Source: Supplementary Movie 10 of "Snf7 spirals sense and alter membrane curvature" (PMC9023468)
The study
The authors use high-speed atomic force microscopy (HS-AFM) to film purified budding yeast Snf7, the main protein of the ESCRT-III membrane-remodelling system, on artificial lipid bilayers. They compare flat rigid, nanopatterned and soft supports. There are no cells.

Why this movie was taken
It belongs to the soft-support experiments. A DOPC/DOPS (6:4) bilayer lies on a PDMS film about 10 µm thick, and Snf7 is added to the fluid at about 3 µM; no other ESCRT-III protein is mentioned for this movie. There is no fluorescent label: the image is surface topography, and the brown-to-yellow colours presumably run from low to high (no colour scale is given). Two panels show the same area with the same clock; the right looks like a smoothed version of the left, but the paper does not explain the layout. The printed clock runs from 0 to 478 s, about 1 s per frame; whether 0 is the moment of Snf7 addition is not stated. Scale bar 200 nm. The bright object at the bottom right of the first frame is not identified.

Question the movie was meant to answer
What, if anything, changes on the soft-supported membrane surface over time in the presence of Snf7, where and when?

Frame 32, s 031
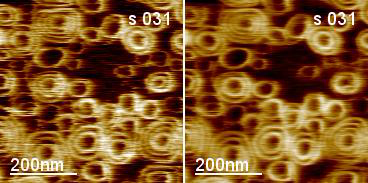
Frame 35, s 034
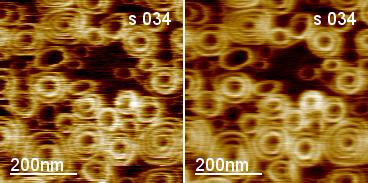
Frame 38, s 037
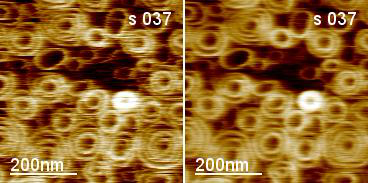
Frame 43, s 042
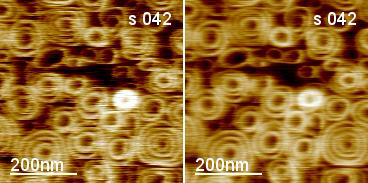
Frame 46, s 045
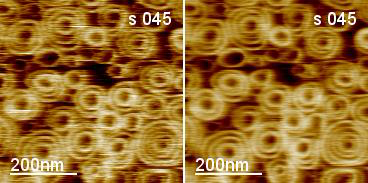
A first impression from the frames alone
One Snf7 ring rises far above its neighbours for about 8 s, then drops back as an open-centred spiral. Seen: the ring brightens from 34 s, exceeds the height scale by 36-37 s with its centre nearly filled, and is back near its neighbours by 45 s, wider and with an open centre. Neighbours stay low and neither panel shows a general jump. Established: Snf7 spirals are proposed to store elastic energy that could buckle a yielding membrane. Inference: a reversible out-of-plane state of a coil on a soft support. A short-lived second Snf7 layer, an overlapping neighbour or an adhering particle would look alike. It is the strongest candidate for the event the experiment sought.

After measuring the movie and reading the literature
Snf7 ring stacks up, then flattens into spiral
One protein ring among about sixty on a soft-supported membrane stands well above its neighbours for about seven seconds and then flattens into a wider spiral, an event the authors already show frame by frame in their Figure 6e.

What cannot be tested comes first. The movie has no height scale, no raw trace and retrace, and no matched rigid-support run, so the mechanism behind this event stays open. 

The event itself is real. It happened once, in 1 of about 60 coils in view. Near 33-35 s a small Snf7 ring at the edge of the crowded zone thickens; at 36-42 s it is the tallest object in the field, with a nearly filled centre. On an approximate height index its rim goes from about 90 as a thin ring to 225-251, a lower bound because the display is nearly saturated, and returns to 178 by 46 s. Neighbours stay at 166-179. No comparable blob occurs in the 479 frames at that threshold, although lower thresholds show a longer-lived, lower raised area and other small ones.

The sequence fits growth upward followed by collapse better than a flat coil that buckles and returns. Before the rise there is only a thin ring, and after the drop there is a wider spiral. Height in the central disc falls by 28%, but the wider 22 px disc changes by +3.1%, within controls of +1.1% with SD 4.4%. That fits material spreading outward. Three points count against reading more into it: the tall heights are clipped, the 18 px disc falls by 5.6%, and the 26 px disc gains 6.9%, so protein growing in could also fill the gap. The rim also looks narrower while tall, but saturation makes this uncertain. A second layer or an overlapping neighbour remains possible. 'Reversible' is not supported, since the ring does not return to its earlier form.

The source paper already shows this. Figure 6e is a frame series of the same ring and Figure 6d includes it in the full field. The authors write that certain spirals seemed to stack vertically before collapsing and growing laterally. Their buckling evidence is separate: in Figure 8 and Movie 16 the inner turn moves down. Conical ESCRT-III spirals are also known from cells (PMC4073282).

None of the five other movies opened showed the event in sampled frames, but most start with mature coils. Movie 7, on rigid mica, has bright mobile coil-like spots, so brightness alone is not specific to soft supports.

Verdict: observation confirmed; out-of-plane growth likely for this one ring; reversible elastic buckling not shown; already in the source paper; low interest.

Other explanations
1. Reversible elastic buckling of a formed flat coil (the first reader's version), about 0.12. For: soft support, fast drop. Against: before the rise there is a thin ring, not a flat spiral; it happened once and ended in a different form; the paper's measured buckling goes down into the PDMS (Fig. 8; Movie 16). Untested: membrane shape below the coil. 
2. Overlap with an adjoining coil or a short second layer, about 0.16. For: rings nucleate against its right side at 30-34 s with a bright lobe between; the measurable excess over neighbours is only about half a layer before clipping, so one extra layer fits. Against: by 36 s it is one concentric ring and the neighbour stays separate. It grades into the stacking explanation. 
3. Particle or vesicle that arrives and leaves, about 0.05. For: height in the centre disc falls by 28%, and in-growth could hide a loss in wider discs. Against: ring shape built up from the rim, and a spiral in its place afterwards. 
4. Scanner, feedback or display artefact, about 0.02. Against: seven consecutive frames, local, neighbours constant.

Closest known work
PMC9023468 (opened): the source paper; same movie, same ring, same description. Only the reader's word 'reversible' and its elastic reading differ, and neither is shown; nothing of substance is left as new. PMC4073282 (opened by keyword passages): conical and flat ESCRT-III spirals by deep-etch EM on membranes of cells depleted of Vps4 (184 spirals, 61% conical). Same: a raised conical coil form beside flat ones. Different: static, heteropolymers in cells, deforming away from the cytoplasm. PMC6806514 (not opened; abstract only): in silico filament geometry and membrane remodelling.

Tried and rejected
My first conservation estimate had no controls; with them it is only weak support. Centre tracking after 46 s hopped to neighbouring rings, so those profiles are not used. The Movie 7 brightness search gives many spots on an uncalibrated grey scale with moving coils, so no rate is claimed. Height in nm could not be recovered: no colour bar and near-saturation.

